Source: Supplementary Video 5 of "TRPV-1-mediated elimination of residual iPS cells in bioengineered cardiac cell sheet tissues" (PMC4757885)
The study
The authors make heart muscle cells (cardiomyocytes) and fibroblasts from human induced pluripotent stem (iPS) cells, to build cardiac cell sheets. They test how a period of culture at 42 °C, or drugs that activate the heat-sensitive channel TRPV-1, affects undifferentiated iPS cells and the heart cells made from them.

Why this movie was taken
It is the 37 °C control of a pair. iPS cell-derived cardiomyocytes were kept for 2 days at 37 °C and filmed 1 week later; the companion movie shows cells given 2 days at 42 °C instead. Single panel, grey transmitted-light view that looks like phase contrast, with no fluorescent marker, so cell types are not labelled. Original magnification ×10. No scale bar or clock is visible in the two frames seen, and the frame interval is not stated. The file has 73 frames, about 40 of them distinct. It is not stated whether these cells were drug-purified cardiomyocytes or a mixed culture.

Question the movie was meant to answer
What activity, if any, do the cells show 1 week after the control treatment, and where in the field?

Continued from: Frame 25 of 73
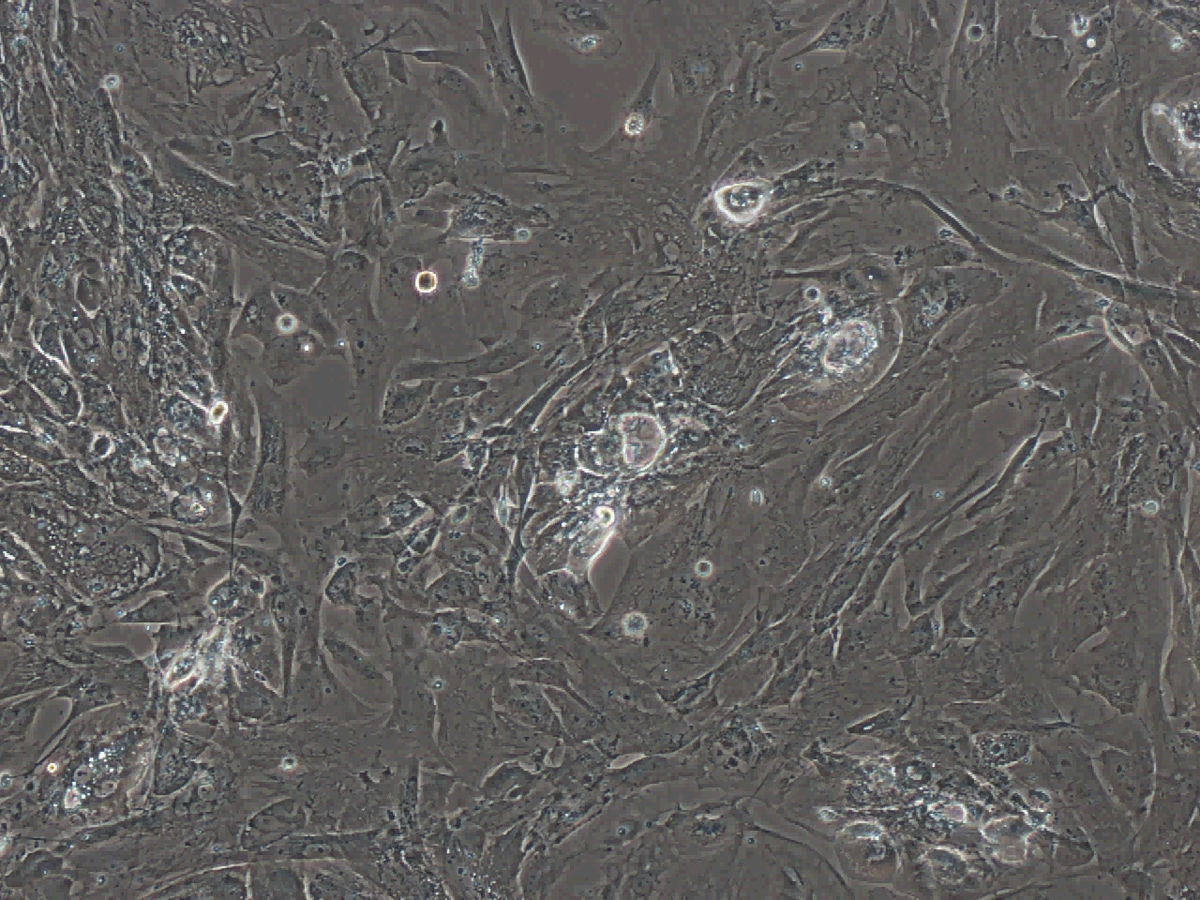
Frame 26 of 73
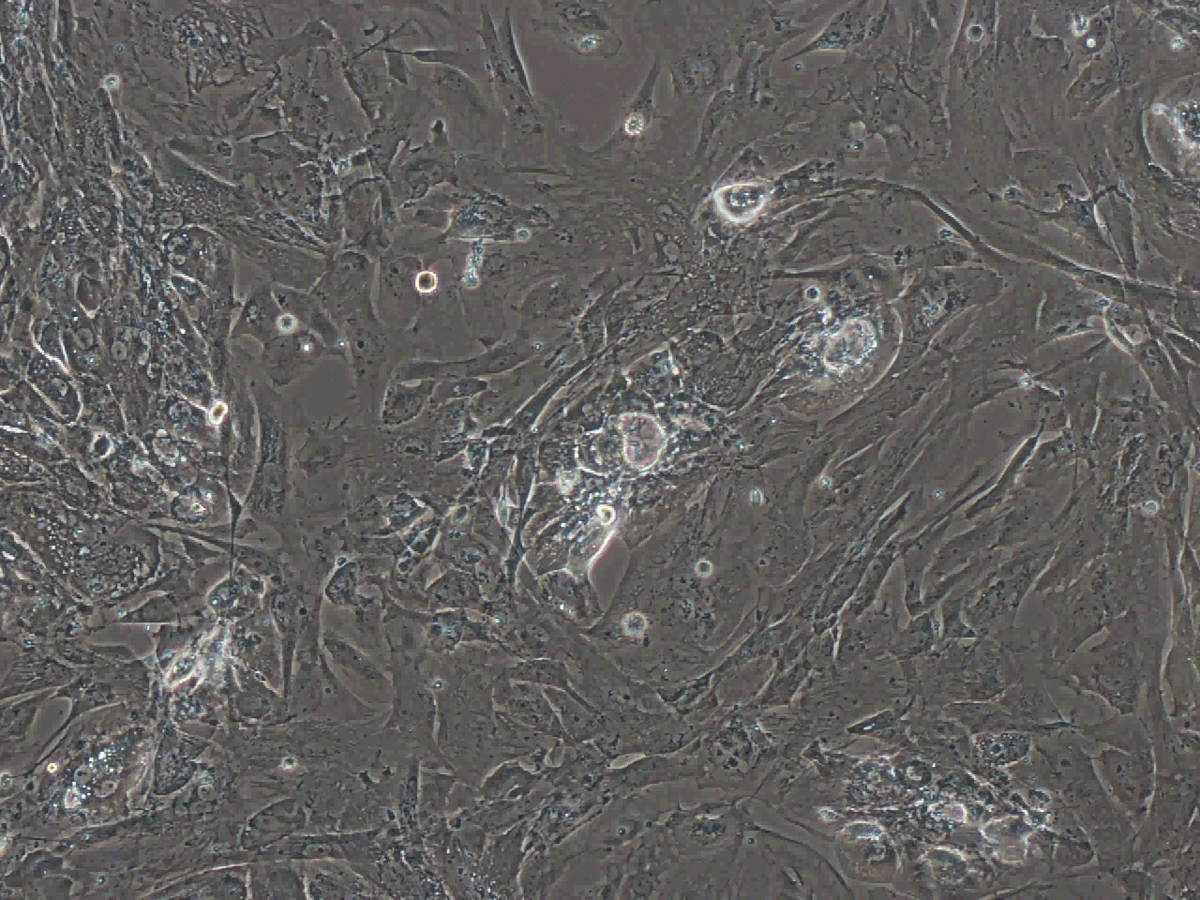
Relaxation of the second beat is under way. The dense colony leads, having lost half to three quarters of its displacement in one frame; the cluster with the rounded body has lost about half, and the rimmed central cluster and the one near the lower edge somewhat less. The granular cells in the margin cluster and the corner cluster below the colony are still held near their peak.

The clusters started together but let go at different speeds. Differences in calcium clearance, action potential length or the stiffness of what each cluster pulls against could all do this, and the movie cannot separate them. In single iPS-derived cardiomyocytes, relaxation also usually takes longer than contraction (PMC3984432).

The colony's border cell swings back with its neighbours, which confirms that it is pulled by them. The flat cells and tapered strand keep their places, so recoil is as local as shortening was.

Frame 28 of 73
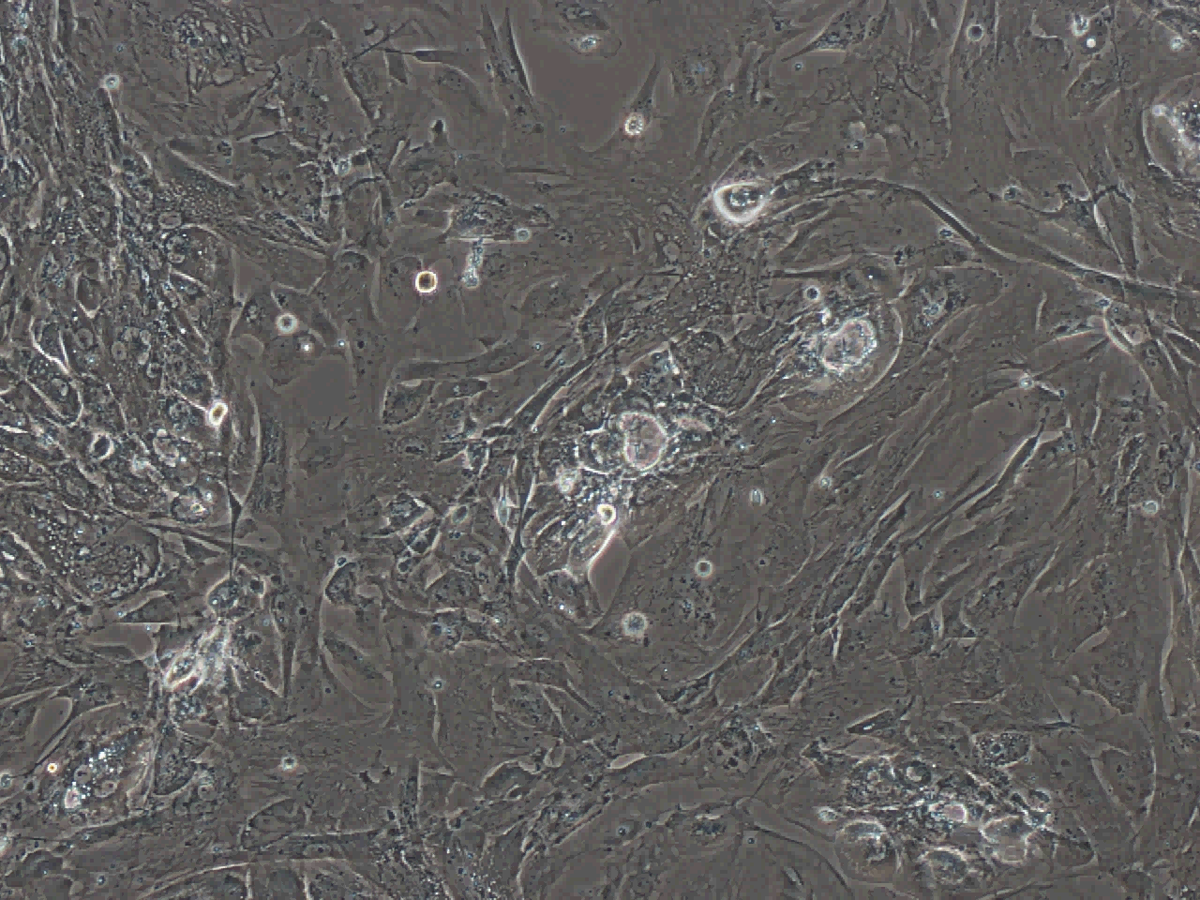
The second beat ends and the clusters return to rest. By the end of the interval the colony and the rounded body's cluster keep only a trace of their displacement, while the rimmed central cluster, the lower-edge cluster and the margin cluster retain a little more. The corner cluster below the colony again recoils last. This repeats the order seen after the first beat, so slow release there is a property of that place, set by its cells or their attachments.

Between the colony and the central clusters, the flat, fibroblast-like cells and the long cells rimming the gap do not move during any phase of the beat, and the tapered strand shifts too little to see. Thin, well-spread cells anchored to the substrate could resist the pull, or the contracting cells may be attached mainly to each other. Either way, the clusters are unlikely to trigger one another by tugging through this region, which makes electrical conduction the better guess for their shared timing.

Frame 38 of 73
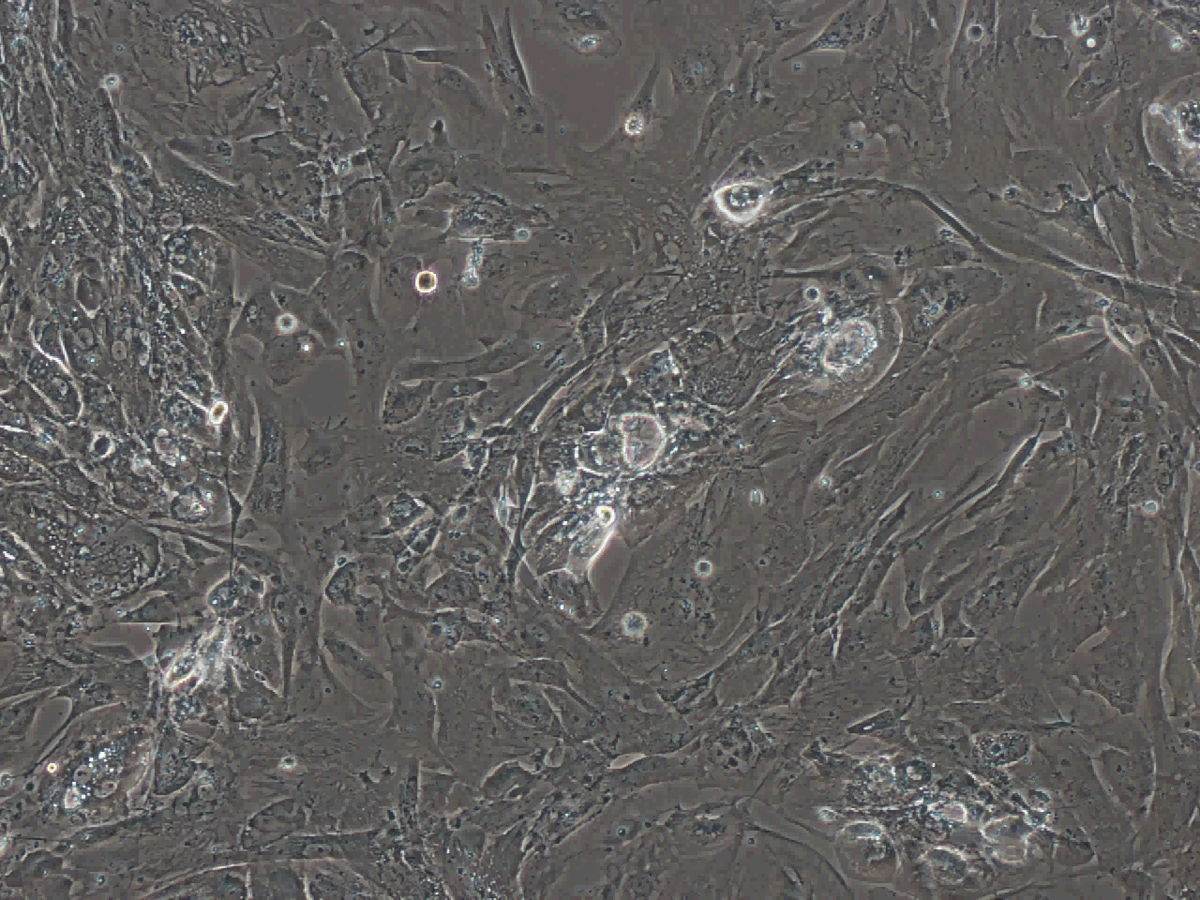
The third beat begins on time. After a still diastolic stretch, the dense colony, both central clusters, the bright cell at the strand's head and the clusters near the lower edge and at the field margin contract together in the final frame, 14 frames after the second onset, the same interval as before. The beating is therefore rhythmic as well as spontaneous.

The large rounded body has lost the corner on its side and become more sharply outlined as the cells around it draw toward the ring-shaped bright cell. The colony's border cell is pulled inward. Most sites are already close to full displacement, so this frame has caught the upstroke late; the corner cluster below the colony is again behind the rest.

A regular interval shared by separate clusters suggests one pacemaking group driving them, although which cells lead cannot be seen at this sampling. Flat cells, gap margins and the tapered strand remain in place.

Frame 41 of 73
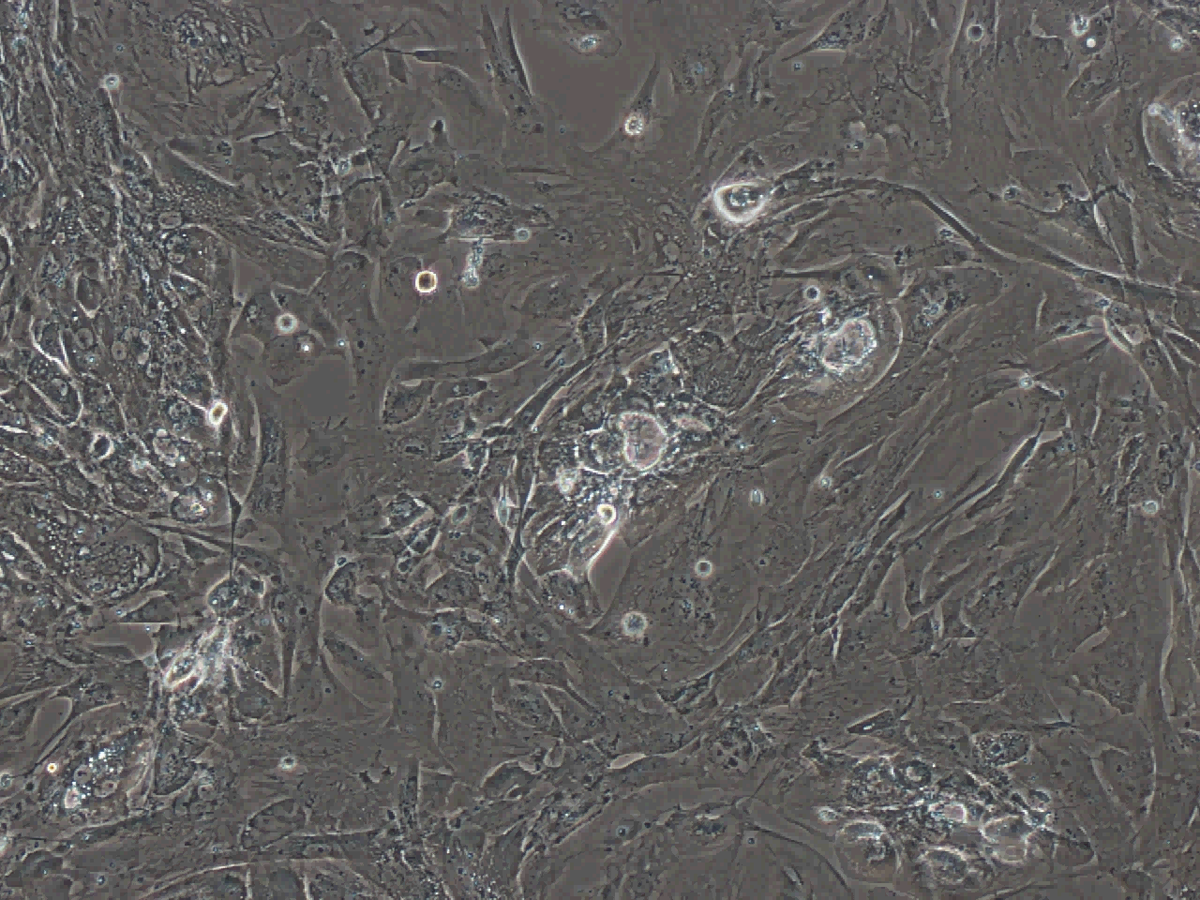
The third beat peaks and relaxes. The clusters gain the last small part of their shortening in the first frame, begin to let go in the next, and by the end of the interval the colony, both central clusters and the lower-edge cluster are nearly back at rest. The rounded body regains its broad shape and the corner on its side, and the border cell returns with the colony.

The granular cells in the margin cluster relax somewhat later, and the corner cluster below the colony is still displaced, as after the earlier beats. Calcium removal probably ends the force in all of them, with local differences in speed or stiffness.

The loose bright body on the margin cluster behaves differently: it creeps steadily toward the middle of the field through both contraction and rest, uncovering paler granules behind it. That is a slow drift or roll of a weakly attached body, separate from the beat of the cells underneath. Flat cells and tapered strand do not visibly move.

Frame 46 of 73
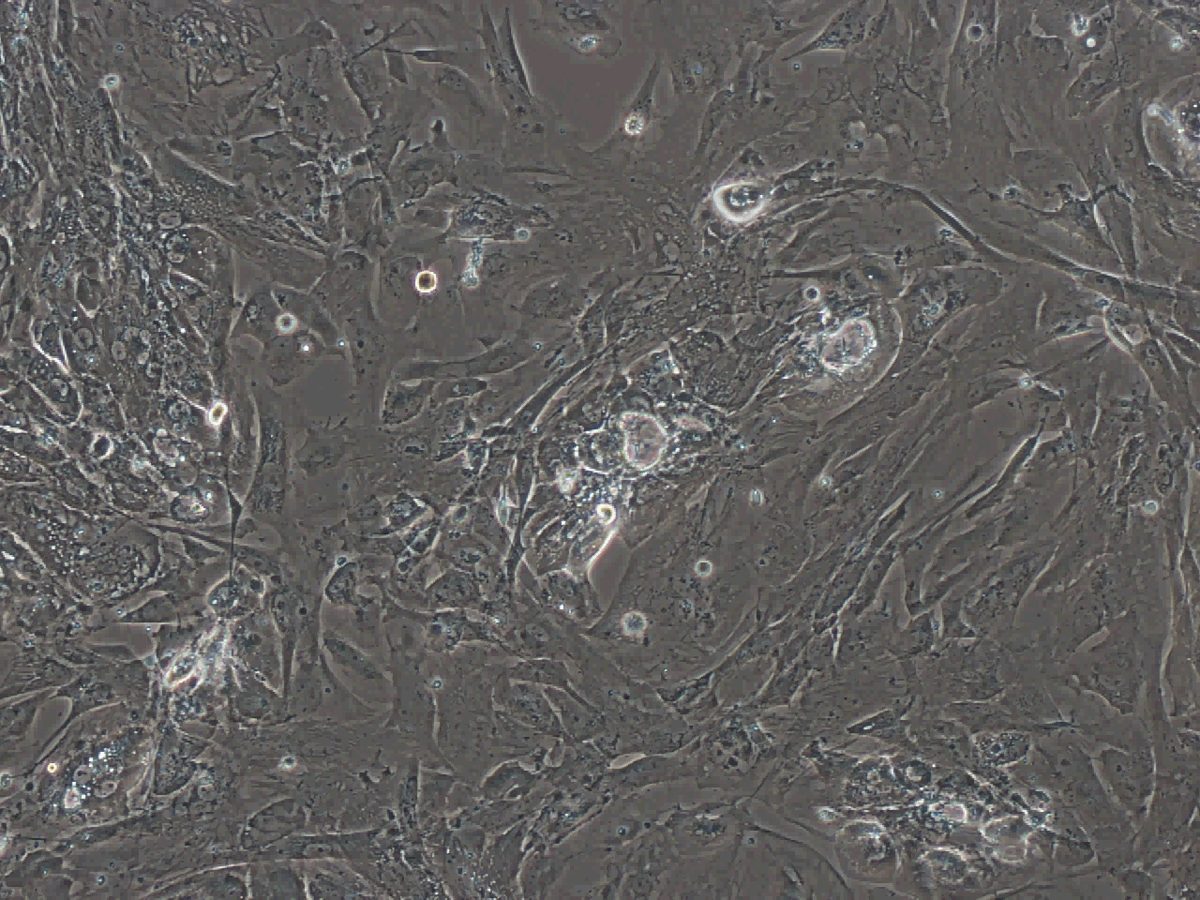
The culture is in diastole. The last residue of the third beat fades from the central clusters and the dense colony, the corner cluster below the colony completes more of its slow recoil, and no site shortens. The rounded body keeps its broad shape, and the border cell, tapered strand and flat cells stay in place.

Stillness here is part of the cycle: the clusters have been at rest for most of every interval between beats, with contraction and relaxation occupying only a few frames. A long resting phase is usual for slowly beating iPS-derived cardiomyocytes (PMC3984432). Cytosolic calcium is probably low now, while pacemaking currents move the membrane toward threshold.

The bright body on the margin cluster shifts slightly further toward the middle of the field although the cells around it are relaxed. Movement that continues through diastole cannot be shortening, so this body is drifting or rolling on the cluster rather than being pulled by a beat.

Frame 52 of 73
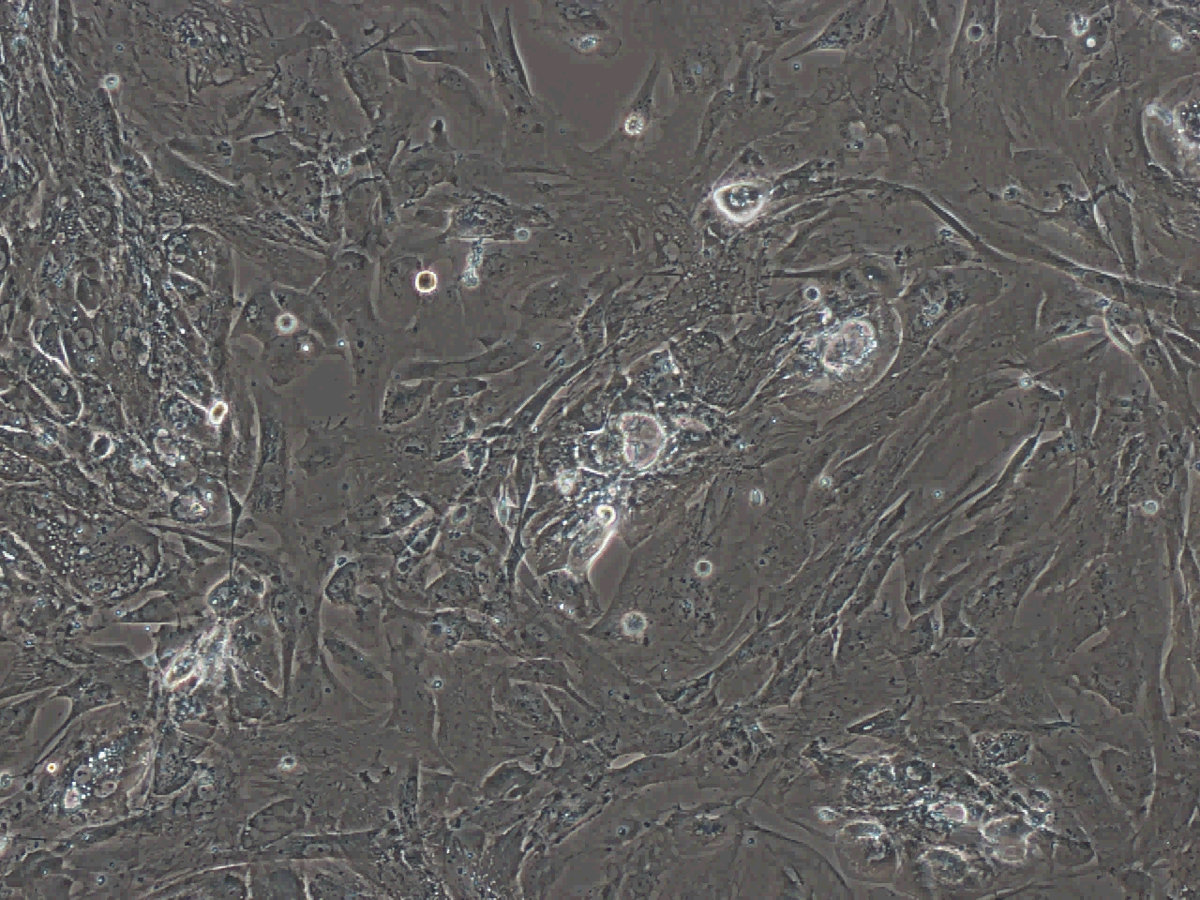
The fourth beat starts in the final frame, again 14 frames after the one before. The dense colony, both central clusters, the bright cell at the strand's head and the clusters at the lower edge and field margin all leave their resting positions together after a motionless pause. The rhythm has now held through three equal intervals.

This frame catches the upstroke early. The colony has already moved more than half as far as in earlier beats and the rounded body about half, while the rimmed central, lower-edge and margin clusters have made a smaller part of their stroke and the corner cluster below the colony none. The colony was also furthest along when the second beat was caught partway. The impulse may therefore reach the colony first, or its cells may simply shorten faster; camera timing cannot distinguish these.

The bare gap, flat cells and tapered strand stay put, so the beginning of the beat is visible only in the thick clusters.

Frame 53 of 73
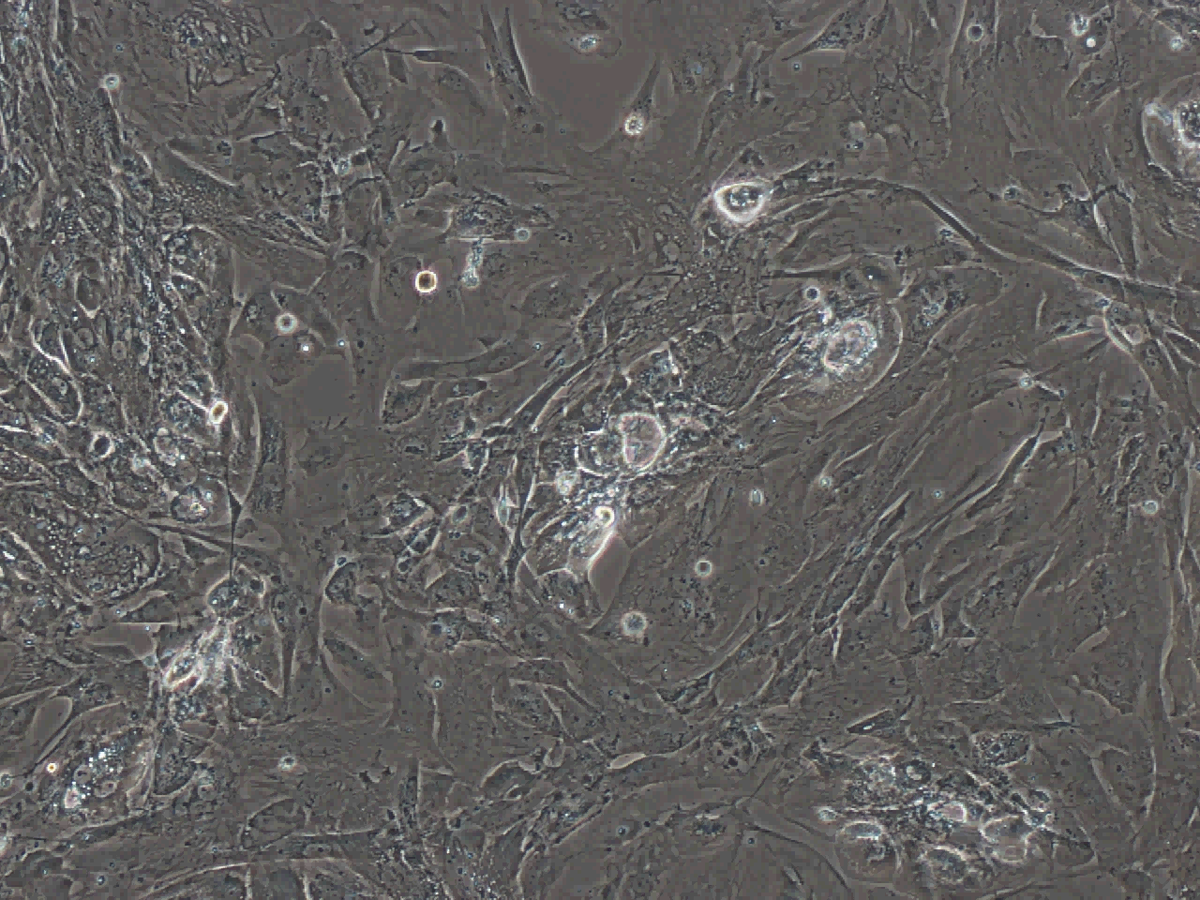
The fourth beat reaches its peak. Within one frame all the active clusters complete their stroke: the large rounded body becomes narrower and more sharply outlined as it is carried toward the ring-shaped bright cell, the granular mass in the rimmed central cluster shifts sideways within its rim, the cluster near the lower edge draws in on itself, and the dense colony pulls its border cell inward. The displacement matches the previous beats, so the force per beat is steady.

The corner cluster below the colony goes from rest to full displacement in this single frame, one frame behind the others. That consistent lag fits delayed conduction, or a slow pull from neighbouring cells. In cultured networks, fibroblasts can link cardiomyocytes electrically but slow the signal between them (PMC3123623), and flat fibroblast-like cells lie between these clusters.

Those flat cells, the bare gap and the tapered strand do not visibly move, so shared timing is easier to explain by electrical coupling than by one cluster pulling on the next.

